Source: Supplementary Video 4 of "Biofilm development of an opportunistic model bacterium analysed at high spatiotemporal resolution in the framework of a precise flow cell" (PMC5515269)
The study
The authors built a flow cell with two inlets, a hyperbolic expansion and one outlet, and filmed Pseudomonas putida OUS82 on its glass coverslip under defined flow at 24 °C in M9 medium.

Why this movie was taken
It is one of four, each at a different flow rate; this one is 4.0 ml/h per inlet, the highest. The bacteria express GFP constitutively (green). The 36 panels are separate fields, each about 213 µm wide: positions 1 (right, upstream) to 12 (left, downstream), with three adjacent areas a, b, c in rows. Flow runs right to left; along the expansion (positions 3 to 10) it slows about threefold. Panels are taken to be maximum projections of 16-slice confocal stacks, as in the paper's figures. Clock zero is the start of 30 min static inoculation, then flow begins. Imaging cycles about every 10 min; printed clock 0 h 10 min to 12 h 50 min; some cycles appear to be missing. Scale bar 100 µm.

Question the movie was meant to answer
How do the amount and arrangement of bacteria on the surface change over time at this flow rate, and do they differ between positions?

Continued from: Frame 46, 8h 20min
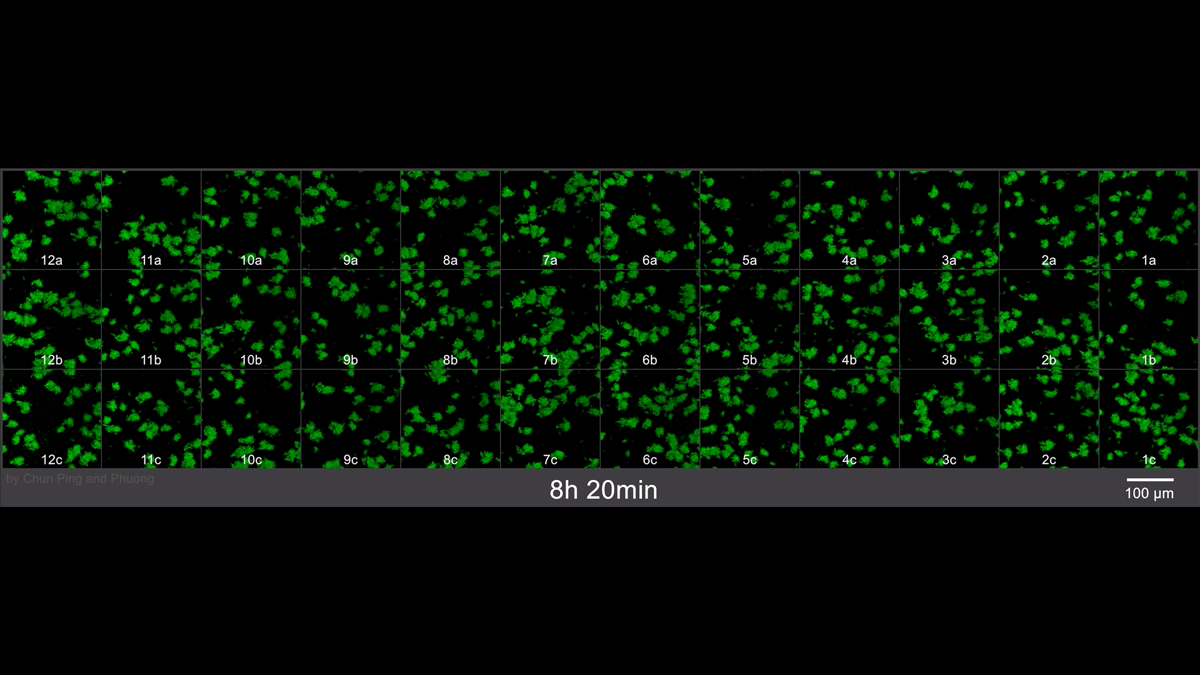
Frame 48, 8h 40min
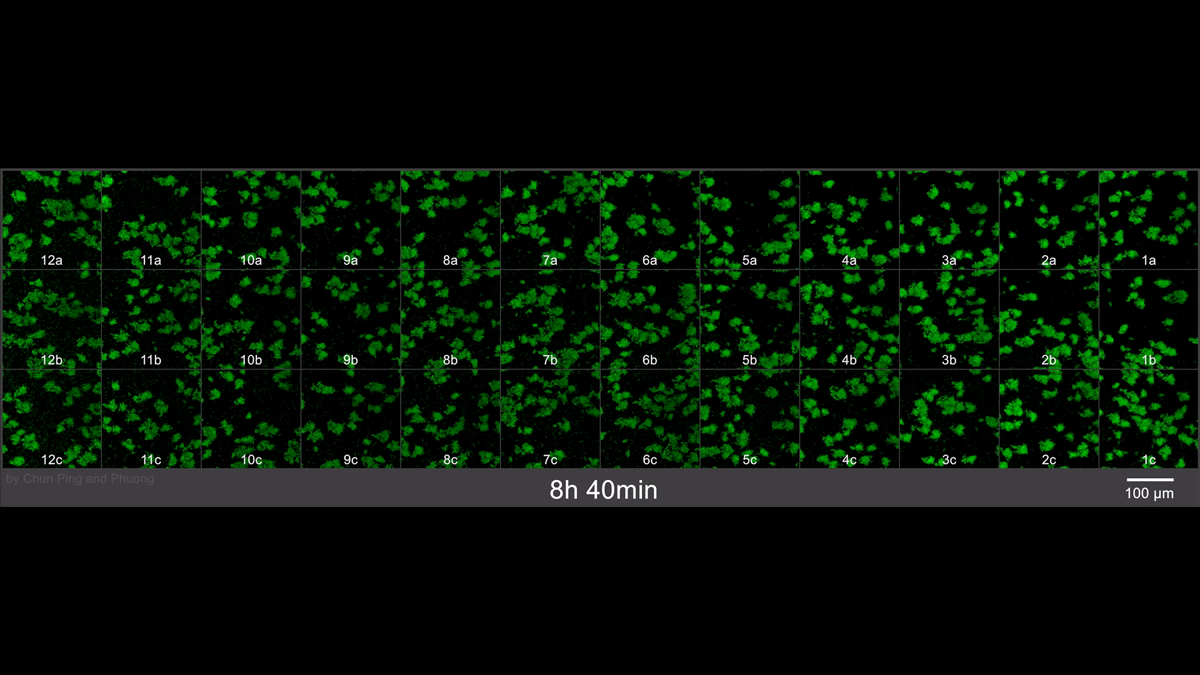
The biofilm is probably beginning to disperse, and for the first time the positions clearly differ. By 8 h 30 min fine specks appear between the colonies of position 12, especially 12b and 12c. Ten minutes later they are dense there, spread through 11 and reach parts of the middle. In 12b the colonies turn dimmer and grainy and some open inside, although their footprints stay put. Cells thus seem to be loosening throughout the colonies and entering the liquid, where the scan catches them as specks. A rise in detector gain would not dim and perforate the colonies.

Colonies in 7c and 6c also loosen, while positions 1 to 3 stay largely compact and bright. Downstream cells receive medium already used upstream, so falling carbon or oxygen may lower c-di-GMP and let LapG release LapA. Slower flow or signals from upstream could also contribute. Some downstream specks may be cells carried from upstream, so speck density alone does not locate their source.

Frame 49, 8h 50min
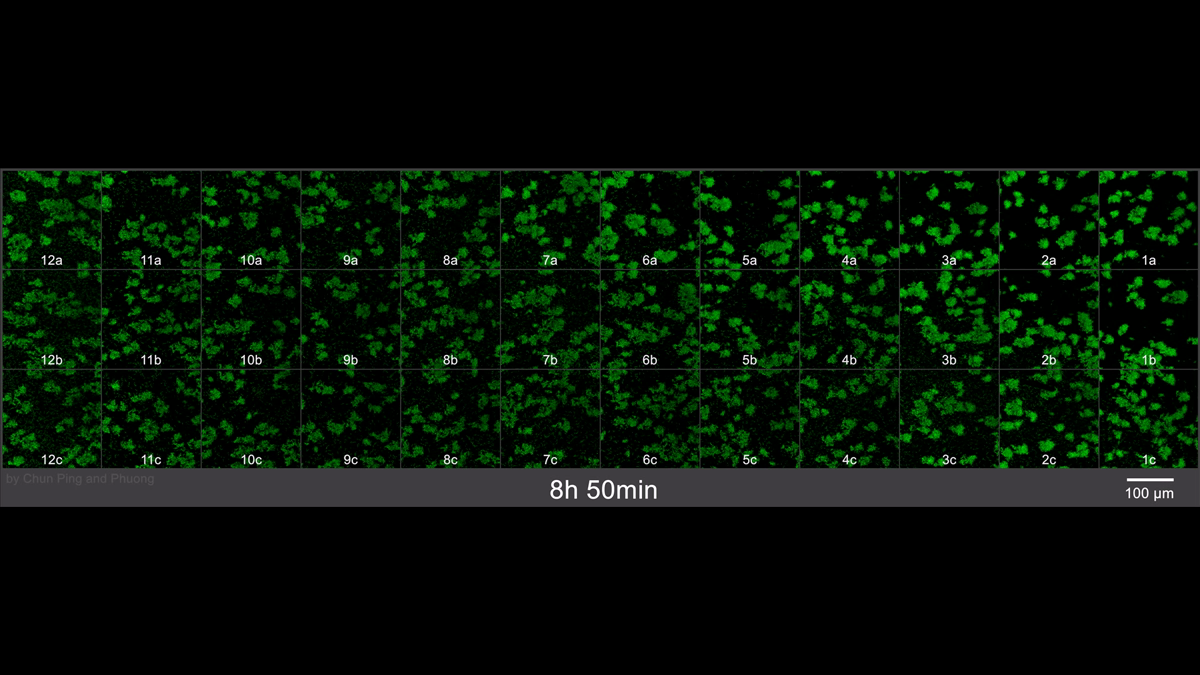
Dispersal is spreading through the chamber against the current. Position 12 began shedding at 8 h 30 min, and by 8 h 50 min colonies in 5 and 4 are loosening too. In 4c a partly open colony breaks into two pieces, in 4b a compact group hollows out, and in 5c several colonies thin and fragment while fine specks fill the spaces between them. In rows a and b, positions 1 and 2 stay compact and nearly free of specks. In row c the front has already gone further: 3c and 2c are full of specks, a group on the upstream side of 2c is dim, and 1c is starting to fray. The specks in 4c and 5c may therefore be released locally or carried from just upstream.

A dissolved signal simply swept downstream from position 1 would not make the downstream end respond first unless it had to build up along the flow. Medium progressively depleted by the growing biofilm would also fit: the depleted zone would lengthen upstream, perhaps lowering c-di-GMP and releasing LapA. Shear alone is unlikely, because the faster flow at 1 and 2 removes little in rows a and b. Row c loosens more than row a, so local conditions matter too.

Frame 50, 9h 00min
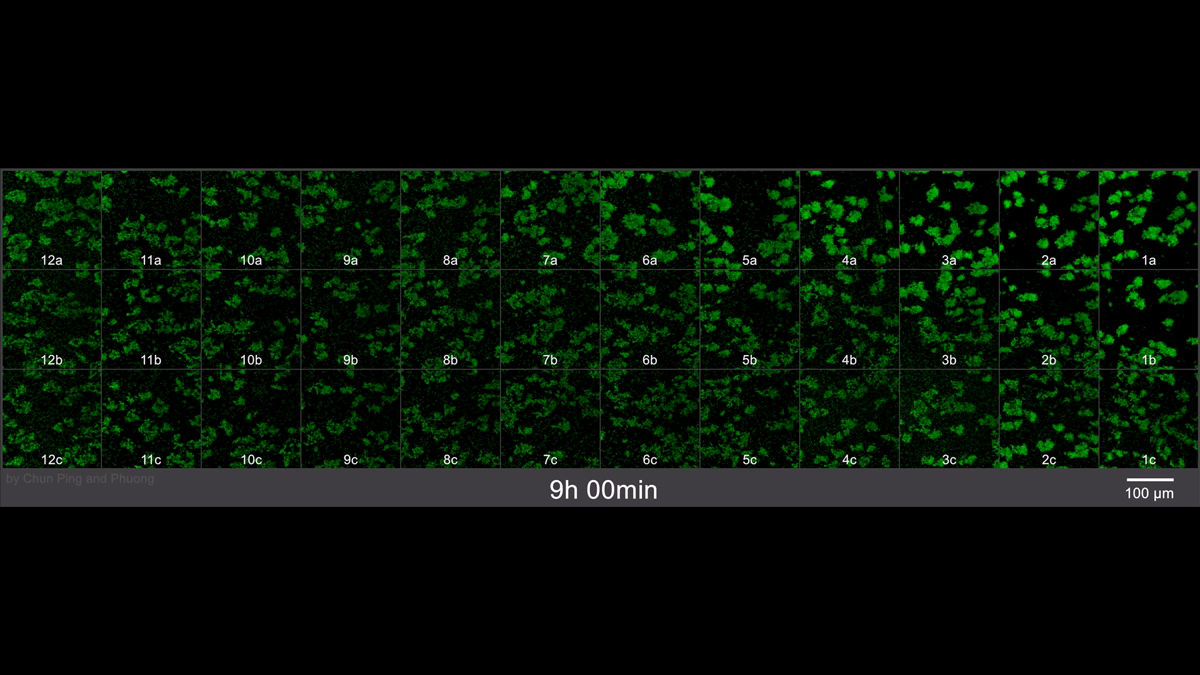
Dispersal has now reached the upstream end, so even colonies in the fastest flow and freshest medium are letting go. In 2b the compact group on the downstream side splits into looser pieces, a colony below it opens into a ring, and others thin into strands while specks spread between them. In 1c, and at the lower edge of the dense group in 1b, colonies dim and fray.

Colonies in 1a, 2a and upper 1b remain compact, so release is also advancing across the flow toward row a. It has not simply started at the outer side of row c, because several colonies in lower 2c are still bright and compact. Neighbouring fields at one position should see similar average flow, so position alone cannot set the timing. Crowded areas are loosening before sparse ones here, which would fit local oxygen or carbon depletion, or a locally accumulating signal, lowering c-di-GMP. A chamber-wide lateral gradient could look the same.

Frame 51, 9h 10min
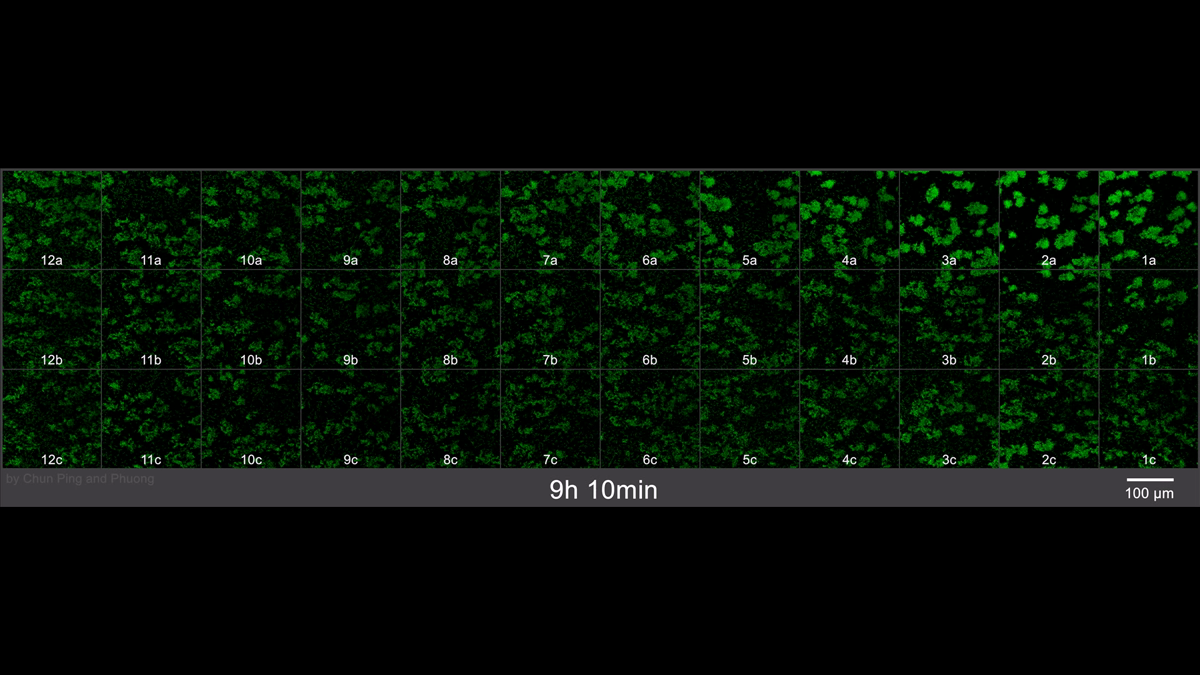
Dispersal is spreading across the upstream end toward row a, and within ten minutes it has loosened most of 1b and 2b. In 2b, colonies that were still traceable patches at 9 h 00 min, although already fraying on the lower side, break into faint strands and grains. The dense group in 1b goes further, from mostly solid to the same thin remains, while specks, probably released cells, spread over the glass between them. Lower 2c lags behind, with some colonies still compact, so the front is patchy and does not run in order from row c.

Isolated colonies in 1b now open as well: one near the middle becomes a ragged ring and the pair above it gapes apart. Equally small, sparse colonies in 2a stay compact, which weakens my suggestion that local crowding sets the timing. A lateral gradient in oxygen, carbon or a signal, lowering c-di-GMP as it passes, now fits better, though the movie shows neither the gradient nor c-di-GMP.

Row a still holds: in 2a two neighbouring colonies grow together, so attached growth and release coexist about one field apart. Colonies in 1a remain largely intact, but specks are beginning to appear around them.

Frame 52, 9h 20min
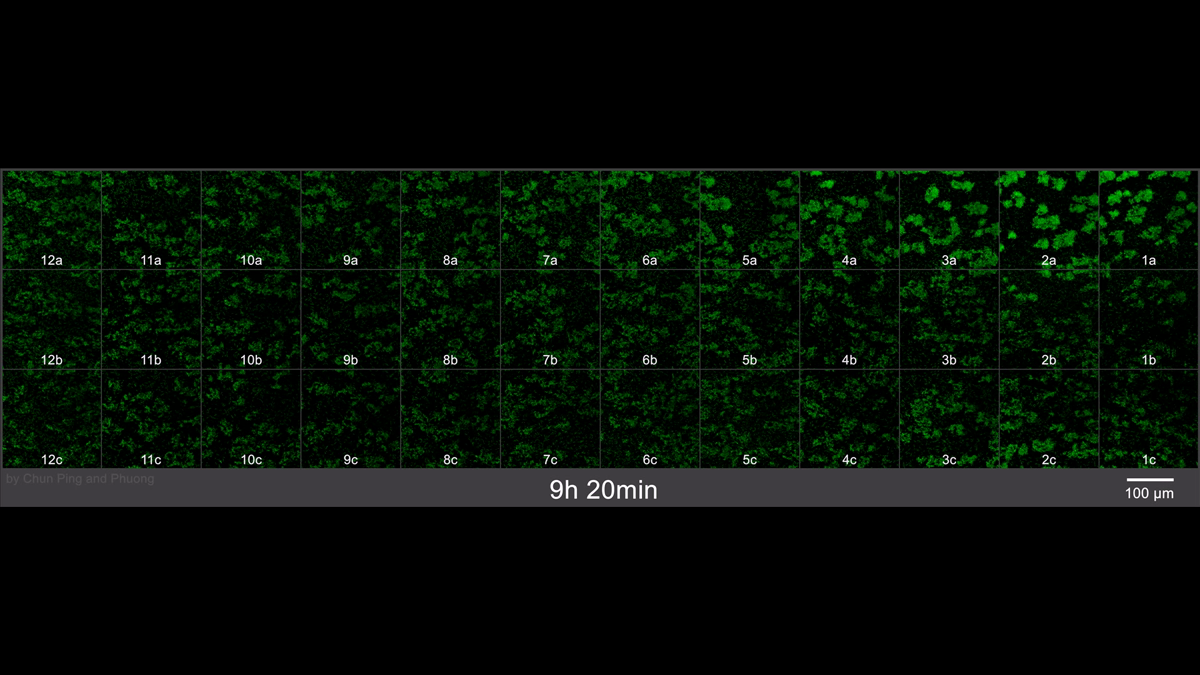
Dispersal has now entered row a at the upstream end, and it reaches 1a before 2a. In 1a the chain of joined colonies on the lower upstream side breaks apart, the colony above it turns dim and porous, and the large central one opens inside while keeping most of its outline. The field loses about an eighth of its GFP signal in ten minutes, while 2a still gains about a tenth. Cells are probably losing adhesion throughout these colonies, as LapA release would allow, rather than being peeled from the rims by shear.

In 1b most colonies fade to faint strands, and lower 2b thins further. Colonies in 2a stay largely compact, and its newly joined pair fills in, although specks now surround them; these are probably cells shed nearby or carried from 1a. Because 2a receives medium that has already passed position 1, depletion along the flow alone cannot explain this order.

Bright colonies also persist in lower 2c while 2b is largely gone, so loosening at this end is strongest around row b and the adjoining part of c.

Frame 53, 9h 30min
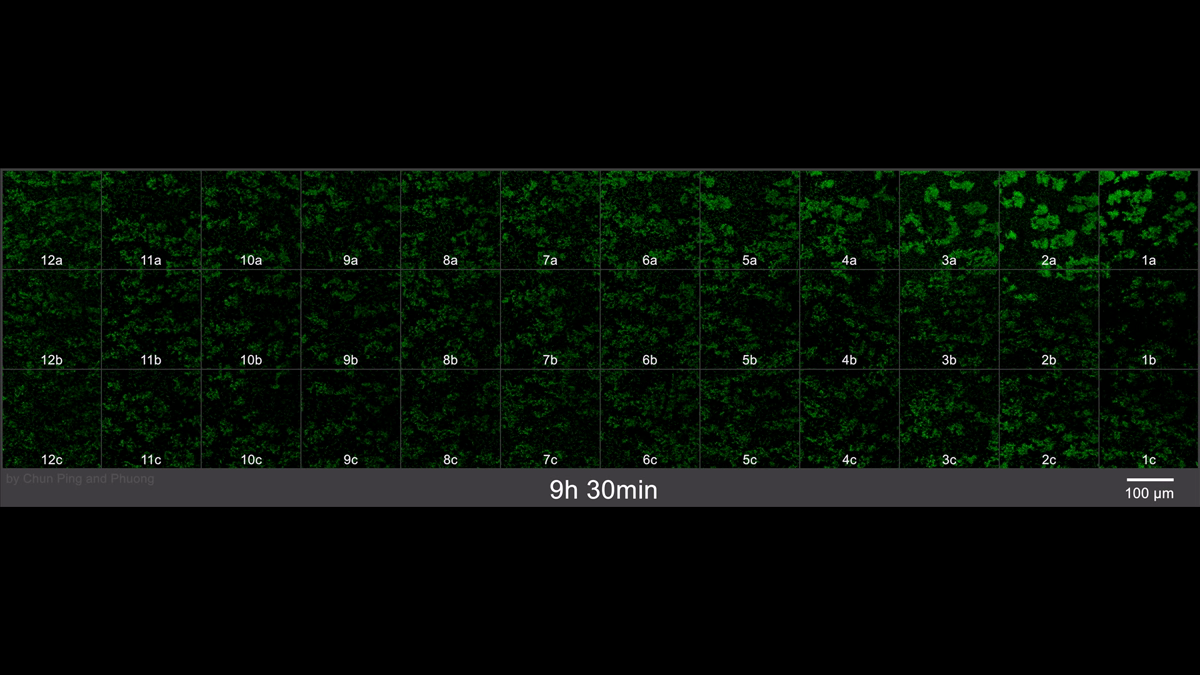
Dispersal has now reached 2a, the last largely compact refuge next to position 1, and is advanced in 3a. In 2a the recently joined pair develops dark gaps inside while keeping its outline, the elongated colony below it becomes porous, and its small neighbour divides into lobes. Specks thicken around them. In 3a one colony hollows into an arch, the large arc loses part of its lower arm, and the crowded group at the lower border frays into strands, while colonies in 3b fade toward scattered grains.

Loss from colony interiors argues against shear simply peeling off the rims. Interior cells may meet the lowest oxygen or carbon and lower c-di-GMP first, letting LapG cut LapA, but the projections cannot show whether the gaps reach the glass.

Some colonies in 1a stay bright, but the field goes on losing signal and now lags behind 2a, so its earlier start holds. Elsewhere release continues at an even pace: positions 4 to 12 lose roughly a tenth of their signal every ten minutes, about the same fraction as in the preceding half hour.

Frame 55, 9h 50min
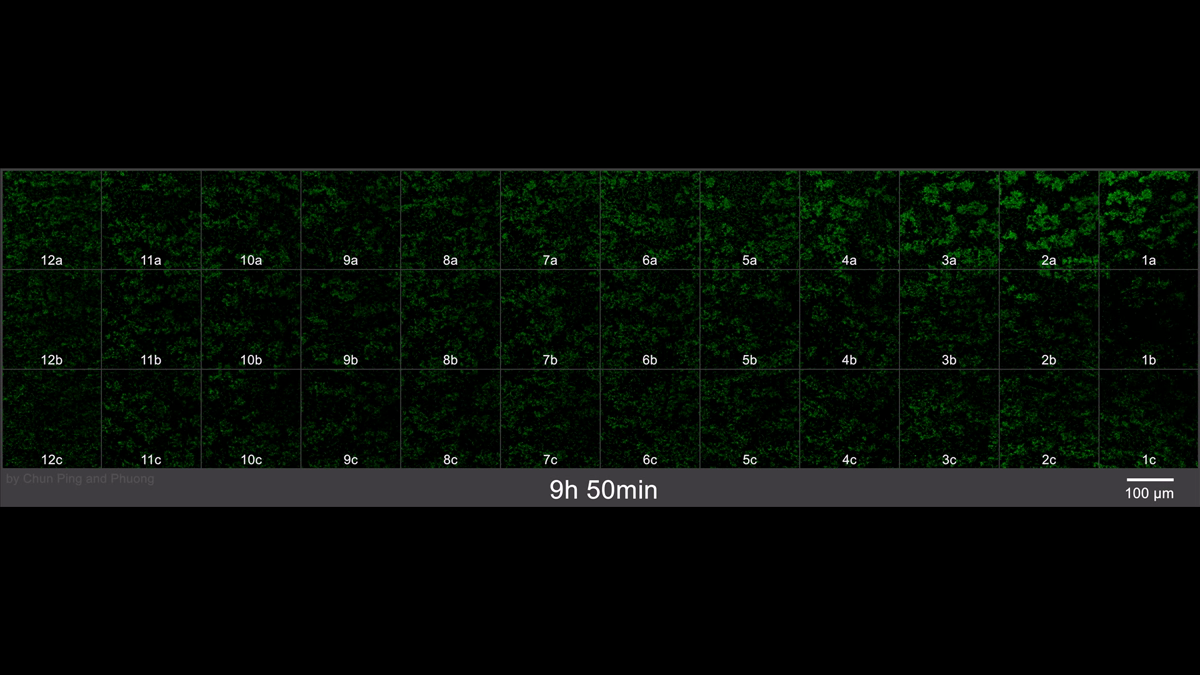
Dispersal is now thinning the last refuge in row a from within, while the remnants elsewhere continue to lose cells at an even pace. In 2a the joined pair turns from a patch with small gaps into an open network over nearly the same footprint, and the field loses about a quarter of its signal in 20 min. The elongated colony below it becomes porous, and the gap to its small neighbour is bridged by loose material, which may be cells shifting sideways as cohesion weakens. Colonies in 3a and 1a also dim and fray. Outlines outlasting interiors again fits widespread adhesion loss, probably through LapA release, better than shear stripping the rims.

In 2b and 3b, strands fade toward scattered grains, and 1b is almost bare, though a small remnant in upper 2b stays in place. Positions 4 to 12 lose about a further fifth of their signal over the 20 min, close to the same fraction per step as before. A constant fractional loss suggests that each attached cell has a similar chance of leaving at any time, although some of the shared dimming could be falling GFP per cell.

Fine specks between colonies in 2a and 3a do not build up into a lasting layer, so flow probably carries most released cells away.

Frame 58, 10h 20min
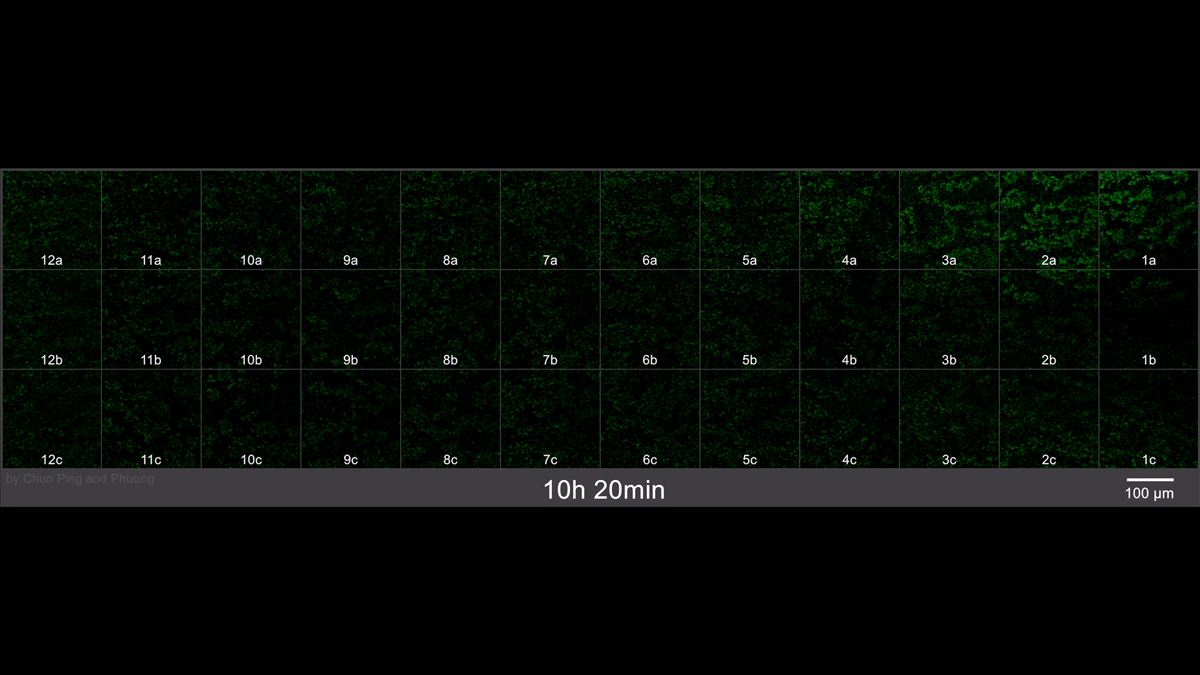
Dispersal is now running down to loosely scattered residual cells, slowly rather than as a sweep. In 4a and 5a, patches that still had recognisable outlines at 9 h 50 min break into separate grains by 10 h 20 min, and the clusters of 5b blur into a sparse, more even scatter. Small remnants, such as the faint ring in 4b, keep their places, so some cells probably still hold adhesin.

The refuge in 1a to 3a is also thinning: the joined pair in 2a becomes ragged strands and the arch in 3a fades, though both remain traceable.

If local depletion alone were lowering c-di-GMP, shrinking biomass should ease demand and slow release, yet even 1a regains nothing. Adhesion loss may therefore be slow to reverse, or cells growing upstream, outside the imaged fields, may still be depleting the medium.

Positions 4 to 12 dim together, so lower GFP per cell or bleaching may exaggerate the loss, but colony fragmentation shows that cells really are leaving.

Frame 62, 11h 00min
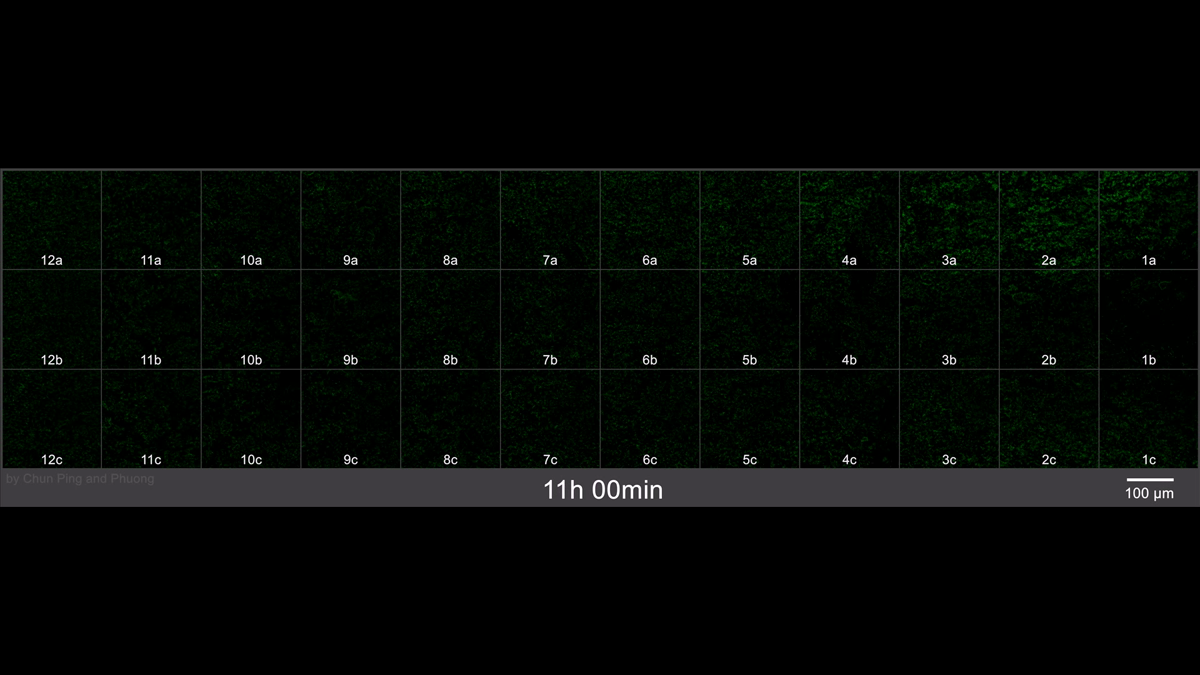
Dispersal is continuing as a slow loss of residual cells, and the last refuge in row a is losing its colony structure. In 2a the ragged strands left by the joined pair break up step by step over 40 min into short pieces and grains, with no sudden drop, and 1a and 3a thin alongside. Cells are probably still losing adhesion a few at a time, perhaps through LapA release, and flow carries them off.

The ring in upper 2b dims but keeps its place and open shape until 11 h. Some rim cells therefore still hold on, and part of the chamber-wide fading is probably weaker GFP per cell or bleaching rather than departure.

No field clearly regrows, although 40 min would allow substantial division in well-fed cells. The remaining cells may be starved, or their daughters may leave without attaching. Row a at positions 1 to 4 still holds the most biomass while neighbouring 1b is nearly bare, so average flow speed alone cannot explain who stays.

